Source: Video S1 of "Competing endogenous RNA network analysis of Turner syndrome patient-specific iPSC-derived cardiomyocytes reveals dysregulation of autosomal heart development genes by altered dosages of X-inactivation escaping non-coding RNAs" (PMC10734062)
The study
The authors make induced pluripotent stem cells (iPSCs) from blood cells of healthy women (46,XX, wild type) and of Turner syndrome patients (45,X), differentiate them into cardiomyocytes in culture, and compare the cells' behaviour and RNA expression.

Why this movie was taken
It is the wild-type example, to be compared with a similar movie of Turner syndrome cells. It shows a wild-type culture on day 8 of a three-step differentiation protocol (media A, B, then maintenance medium), before the step that enriches for cardiomyocytes on day 12, so other cell types may be present. Single panel, greyscale, apparently transmitted light; no fluorescent marker is described. No drug or gene knockdown is mentioned for this sample. The blue strip along the top seems to be part of a software window, not the sample. Which of the three wild-type lines is shown, the frame interval and the scale are not given; 72 frames.

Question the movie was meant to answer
What movement, if any, do the cells show at this stage, where in the field, and with what timing?

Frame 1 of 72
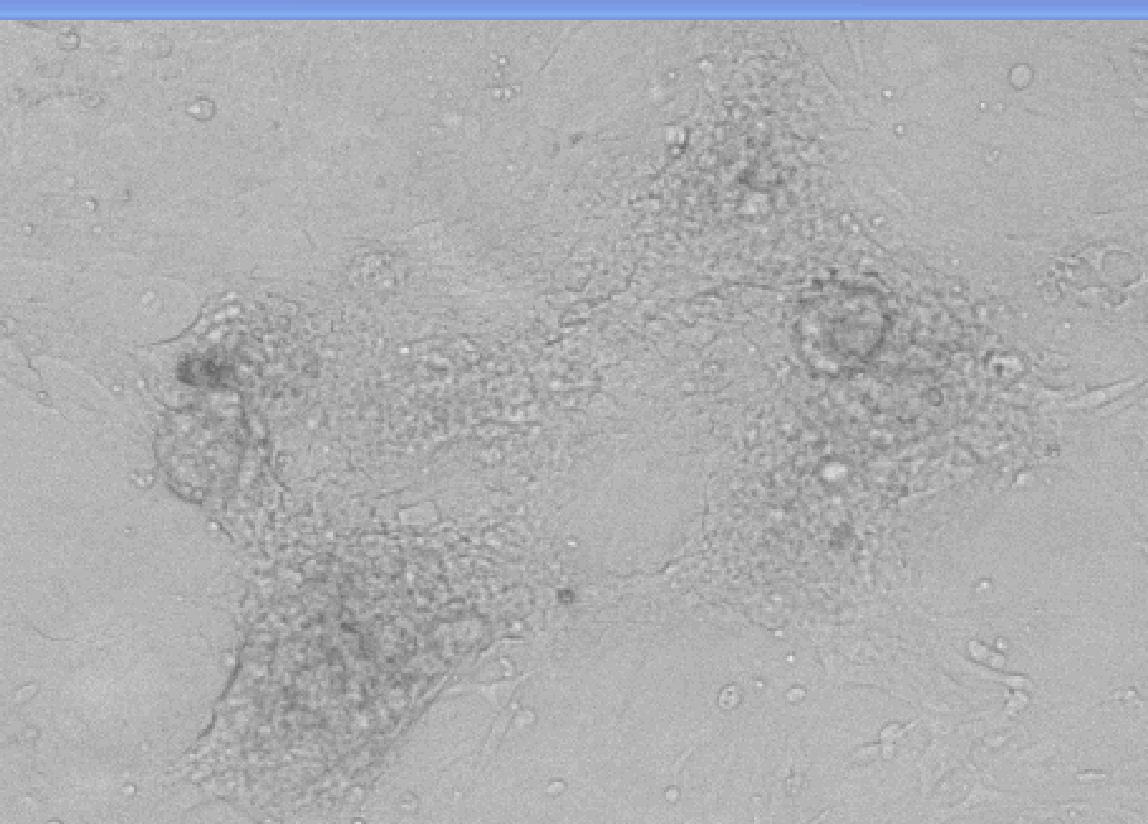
By day 8 the iPSC-derived cells in this wild-type culture have sorted into thick, multilayered patches joined by thinner bridges, with much flatter cells spread between and around them. The patches look granular because many small, closely packed cells refract the transmitted light. They are the likeliest home of young cardiomyocytes, but nothing here marks cell identity, and before enrichment the flat, elongated cells at the margins are probably non-cardiac, perhaps stromal. Several patch edges are smooth and drawn taut between anchor points, which suggests that the tissue carries resting tension. The rounded, rimmed structure in one patch may be a small cyst or a curled-up cell mound, and the dense clump at the far end of the network may be piled-up or dying cells.

In stem-cell cardiomyocytes generally, spontaneous depolarisation opens L-type calcium channels, calcium is released from internal stores, and immature sarcomeres shorten. Gap junctions pass the excitation on, so connected cells beat together and tug passive neighbours along. The movie tests whether this has begun here, in which patches, and whether linked patches share one rhythm. A single still cannot show whether the cells are contracting or relaxed, so this frame serves only as the reference shape.

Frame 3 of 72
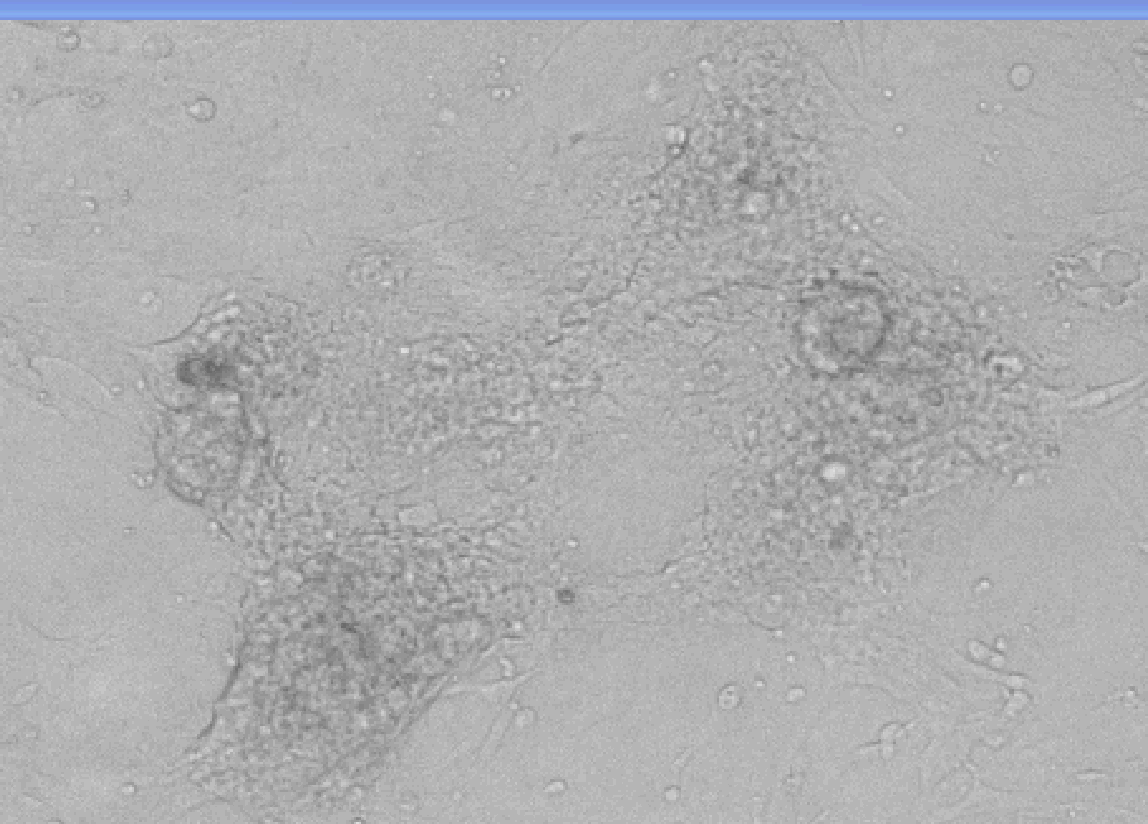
The culture holds still over these three frames. The dense clump, the rimmed mound, the taut patch edges and the bridges between patches keep their positions and spacing, and the faint changes in grain within the thinner cell sheet look like image softening rather than cells shortening.

This stillness fits either tissue that is not contracting or cardiomyocytes resting between beats. In beating stem-cell cardiomyocytes generally, calcium is pumped back into stores and out of the cell after each contraction, the sarcomeres lengthen, and the cells stay quiet until pacemaker-like currents bring the membrane back to threshold. If these patches do beat, the frame 1 shape is therefore probably the relaxed one, since a cell in mid-twitch would be expected to change shape. Without the frame interval, the pause cannot be given a duration, and three frames are too few to call the culture silent.

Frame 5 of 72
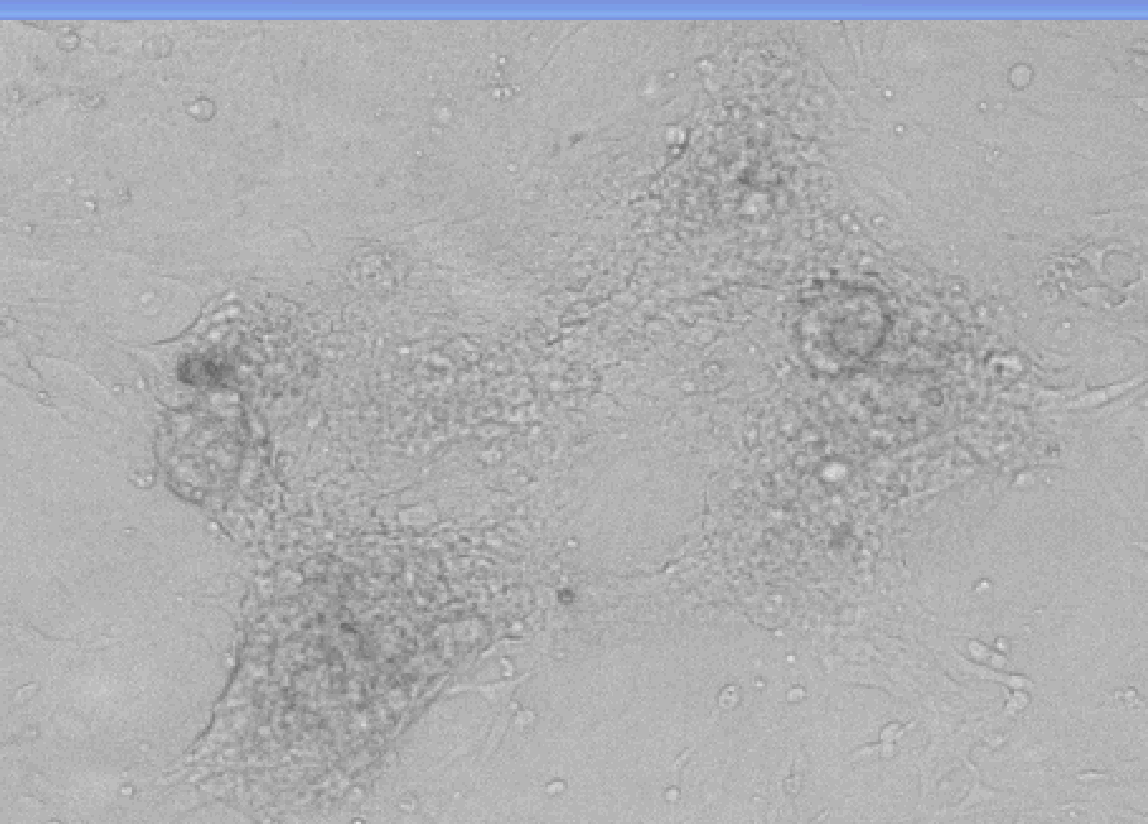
The first movement of the culture appears at frame 5, when the outer corner of the thick lower patch is drawn outward, away from the network, along the fine strands that run from it across the flat cells. The pull is small, under half the shift a clear twitch would probably need to be obvious by eye, and it fades within a short distance into the patch. The patch core, the dense clump and the rimmed mound have not moved.

A pull directed out of the patch is unlikely to come from shortening of the patch itself, which would draw the corner inward. Probably contractile tissue beyond the corner, at or outside the field's edge, has shortened and tugged the strands. In stem-cell cardiomyocytes generally, excitation can spread from such a neighbour, if gap junctions link them, or the tug can be purely mechanical. The remaining patches still hold the frame 1 shape, so they are at rest or approaching threshold, which involves no shortening.

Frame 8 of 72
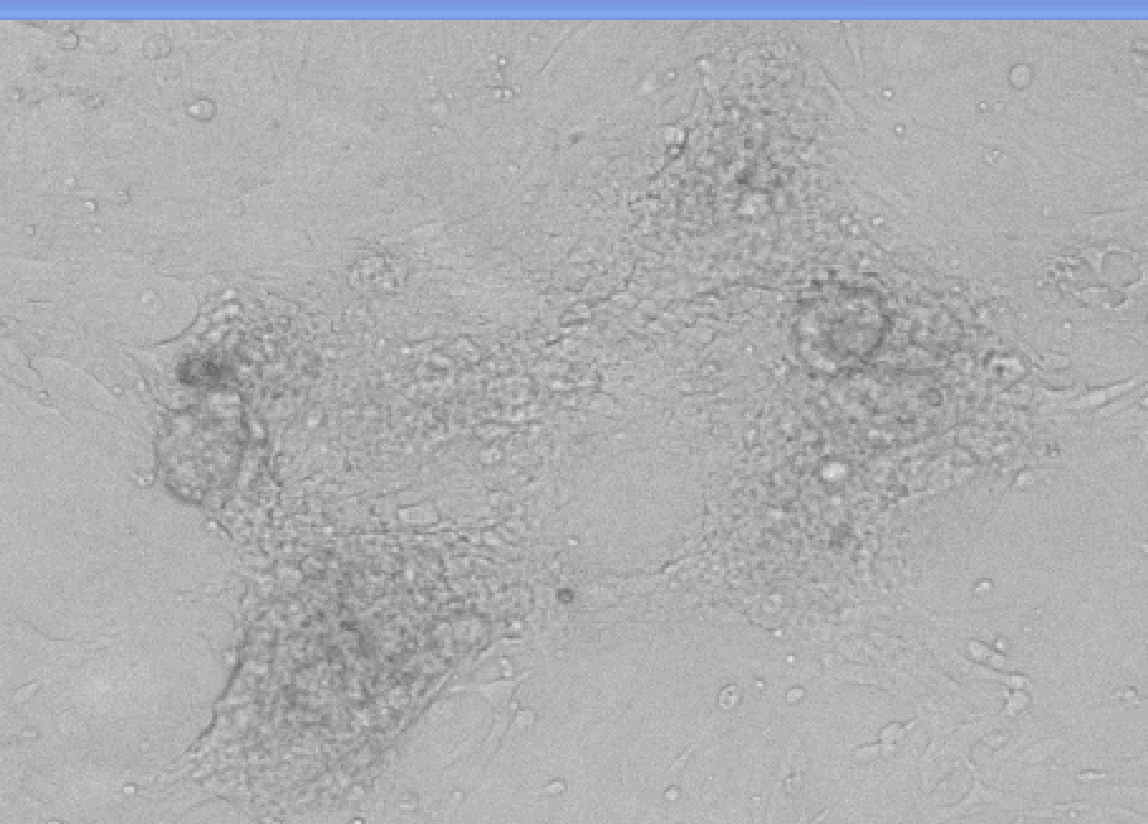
The whole network of patches beats between frames 6 and 8. At frame 6 the dense clump and the far tip of the mound patch already move inward, and the lower patch and the mound patch each begin to draw in on themselves. At frame 7 every patch is pulled toward the middle of the network: the clump and lobe, the lower patch, the rimmed mound and the third patch beyond it. The mound shifts by about a twentieth of its own width. By frame 8 the clump is back while the lower patch and the patch beyond the mound are still displaced, so the ends that moved first also recover first.

Because opposite sides of both large patches approach each other, each probably contains its own shortening cells and is not merely towed. Patches converging together and springing back within about three frames is what sarcomere shortening followed by elastic recoil would do. It makes spontaneous cardiomyocyte beating by far the likeliest reading, although calcium and cell identity are not shown. The flat cells just outside the mound patch are drawn slightly toward it, while flat cells farther away stay put, so the force dies out over a short distance.

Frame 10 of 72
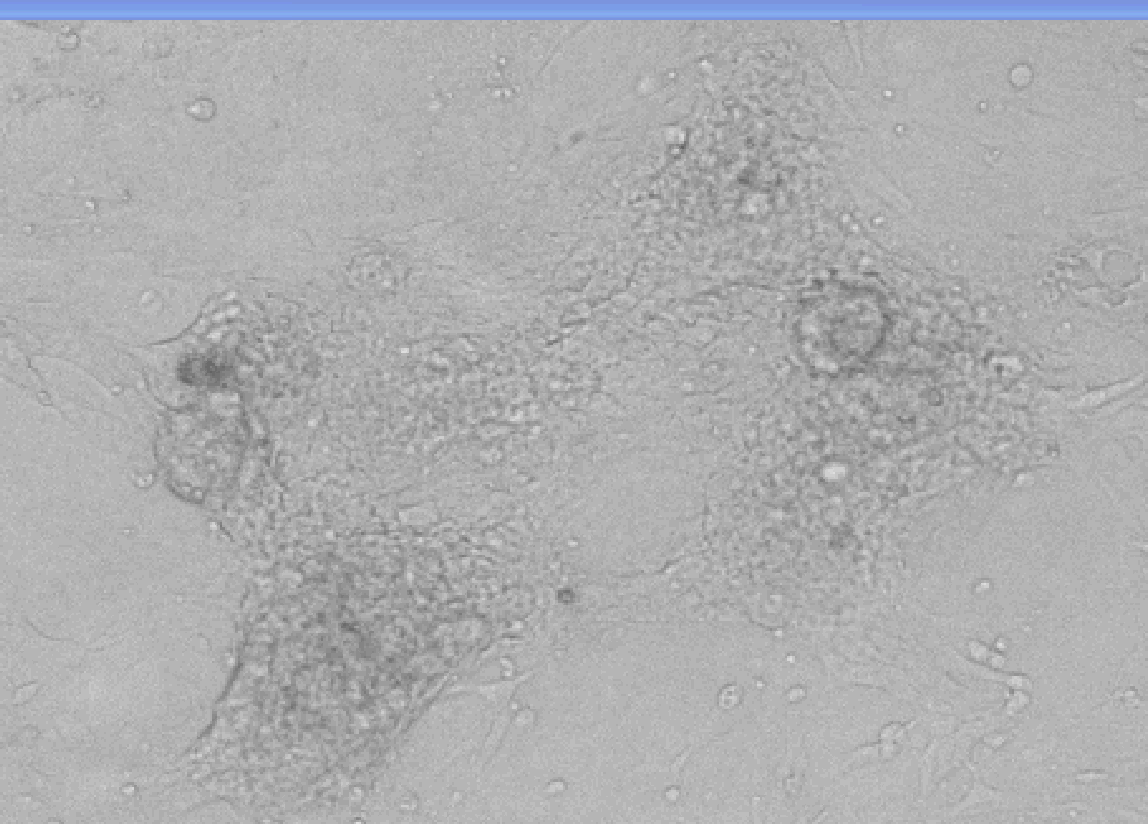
The culture has finished recoiling and is back in diastole at frame 10. At frame 9 the mound and the lower patch still sit very slightly toward the centre of the network; by frame 10 the patches, the lobe and the taut outer margin of the lower patch are again in the places they held before the beat.

Return to the same shape shows that the beat was elastic: stretched matrix, strands and non-cardiac neighbours probably store the work of shortening and pull the cells back to length. In stem-cell cardiomyocytes generally, relaxation begins as calcium is pumped into stores and out of the cell, and the slow last part of the recovery could reflect that removal or the viscous drag of the multilayer; this movie cannot tell them apart. The fine lines along the lower patch's upper border, which looked sharper during the beat, have softened as the tissue settled, so the earlier sharpening was probably cells drawn together or shifted in focus.

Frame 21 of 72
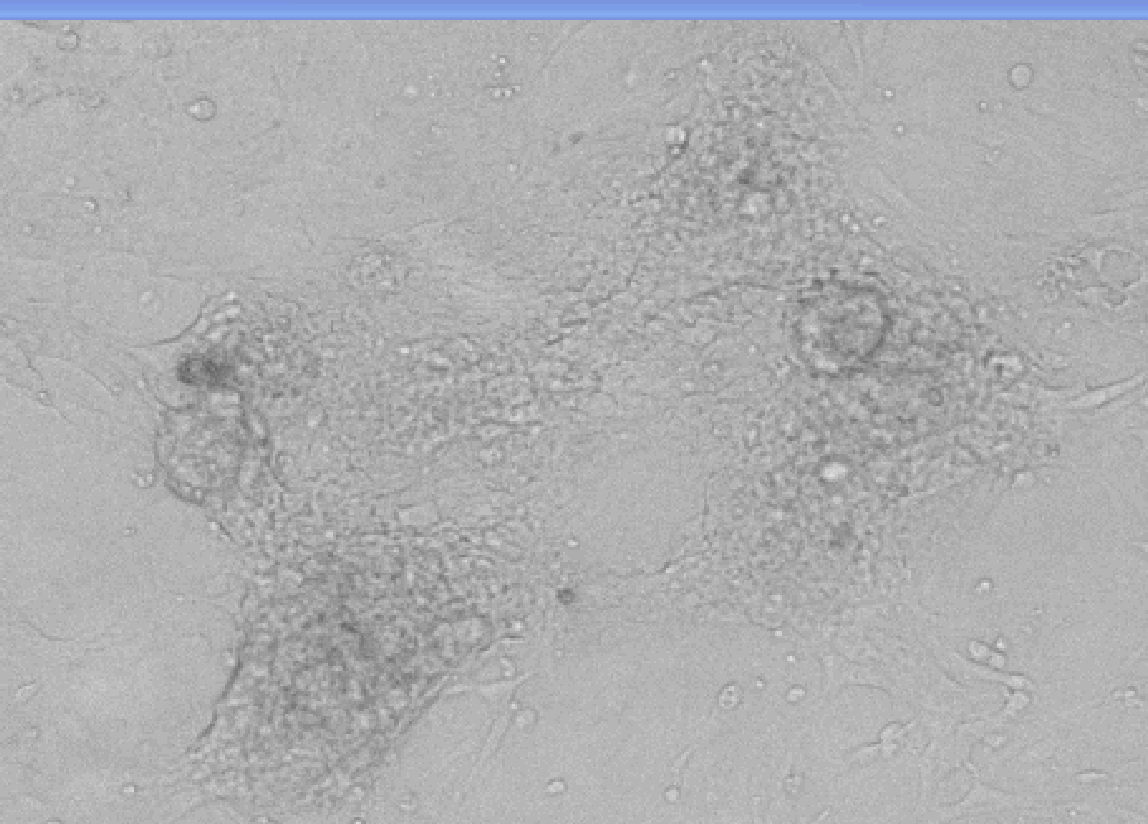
The network beats a second time, at frames 16 to 18, and is at rest again by frame 21. The order repeats that of the first beat: the dense clump and the far tip of the mound patch start at frame 16, all patches converge on the middle of the network at frame 17, and they are nearly back at frame 18. The rimmed mound travels as far as before, so each beat develops similar force against the same elastic load. A faint outward tug on the lower patch's outer corner at frame 15 again comes first.

The two beats are about ten frames apart, with a quiet pause of roughly six frames between them. That repetition supports a pacemaker: in stem-cell cardiomyocytes generally, slow diastolic depolarisation brings excitable cells to threshold and gap junctions spread the impulse. Because widely separated patches contract within one frame of each other, they very probably share one rhythm, carried through the bridges electrically, mechanically or both.

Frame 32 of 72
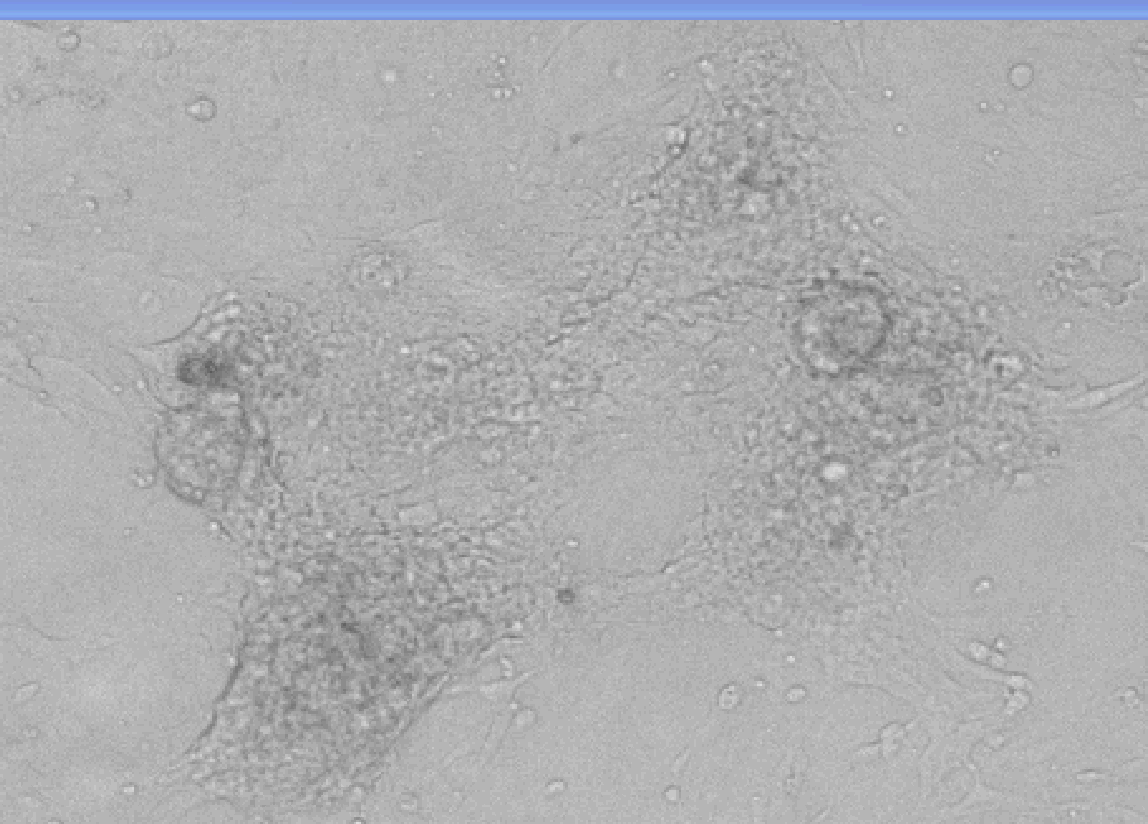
The network beats a third time around frames 25 to 27 and rests again by frame 28, with frame 32 showing the unchanged diastolic shape. At frame 24 the outer corner of the lower patch is tugged outward while all the other patches are still. At frame 25 the clump and the far tip of the mound patch start inward, and at frame 26 every patch is drawn toward the centre. At frame 27 the clump has recovered, but the lower patch and the patch beyond the mound are still displaced. The changing crease inside the lower patch is therefore its packed cells being carried with the beat.

The corner tug again precedes the beat by about two frames, so the tissue pulling on it could be the source that paces the network, or a separate beating patch that happens to fire earlier. The outer ends moving first need not mean that they are excited first: in sheets of stem-cell cardiomyocytes, contraction can start at several sites in an order that does not follow the electrical wave [PMC7511828]. The beat comes about nine and a half frames after the last.

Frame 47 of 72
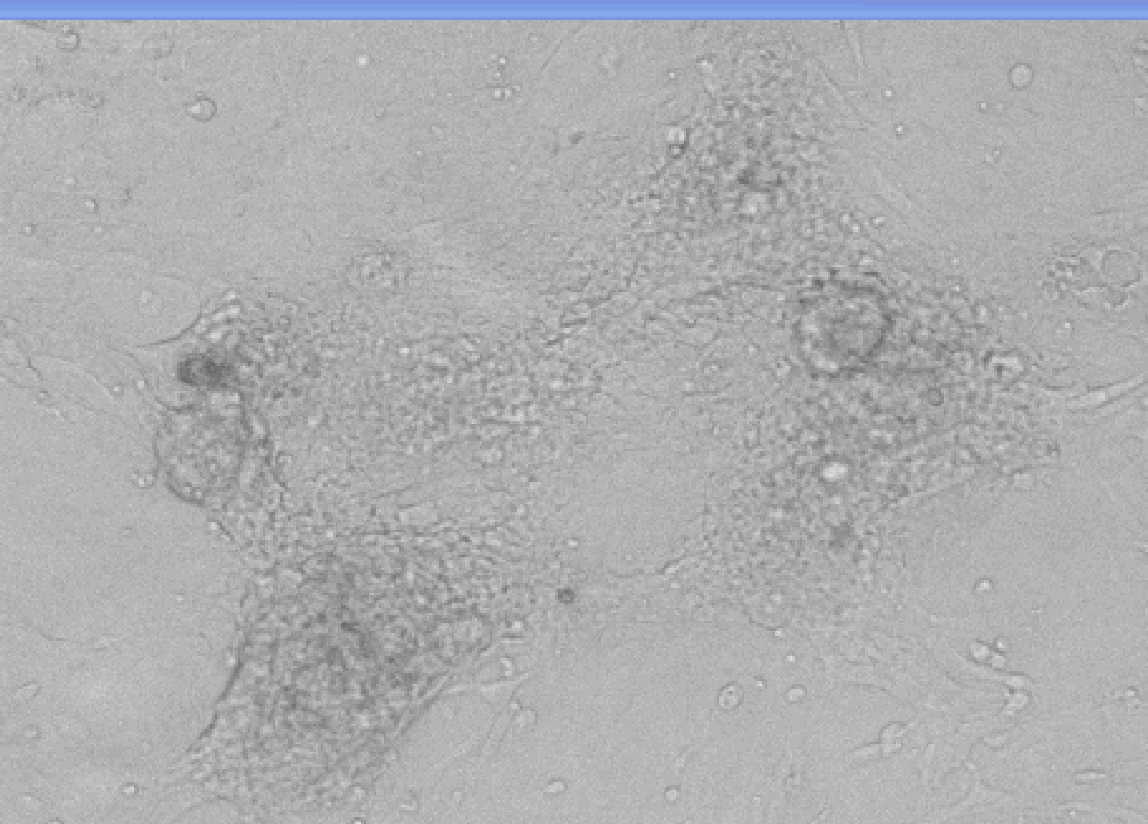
The network beats twice more in this stretch, at frames 34 to 36 and again at frames 44 and 45, and has recovered by frame 47. Both beats involve all the patches, including the rimmed mound, which swings toward the centre of the network as far as before. In the second beat the order is plain: the clump and the far tip of the mound patch are farthest in at frame 44, while the lower patch and the patch beyond the mound go farthest at frame 45. At frame 44 the lower patch is about one to one and a half percent shorter in each direction, so its own cells are probably shortening while it is also hauled toward its neighbours.

The outer corner of the lower patch is tugged outward at frame 43, just before the second of these beats, but no tug was caught before the first. Either it fell between frames or it is not a fixed trigger. The spacing is about eight and a half frames, then nearly ten, so the pacemaker varies a little from beat to beat or the capture is uneven.

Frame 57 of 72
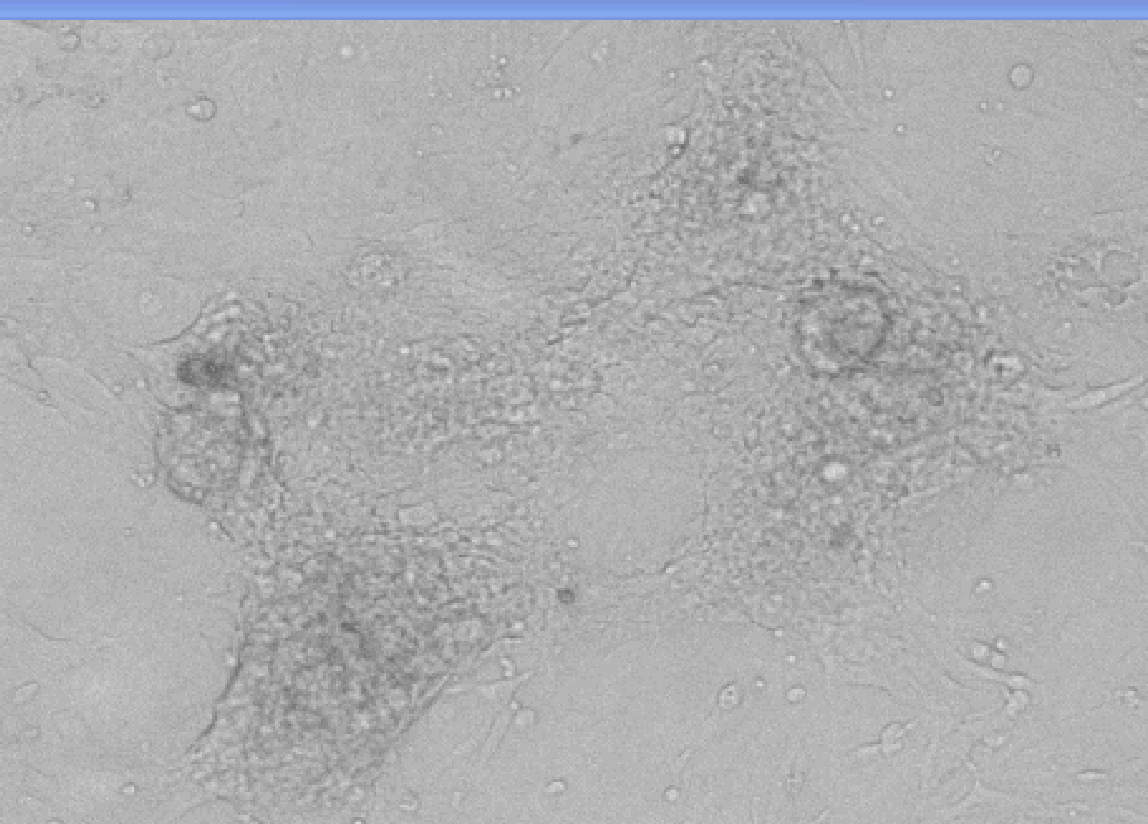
The network beats again at frames 52 and 53 and is at rest by frame 55, with frame 57 in diastole. The clump and the far tip of the mound patch lead at frame 52, and at frame 53 the mound, the lower patch and the patch beyond the mound are all drawn to the centre by about the same distance as in earlier beats. The beat follows the last by about eight frames, a slightly shorter pause than before.

The outer corner of the lower patch behaves differently this time. No outward tug comes before the beat, and at frame 53 the corner stays almost where it was although the rest of the patch is fully displaced. In earlier beats the corner moved inward with the patch. Something beyond it is therefore probably pulling outward at the same moment and cancelling the inward haul. A pull that earlier came about two frames ahead and now coincides with the beat is hard to reconcile with a trigger tightly coupled to the network. It fits better with separate contractile tissue at or beyond the field's edge keeping its own time. The steady shape between beats still shows no lasting compaction or detachment.

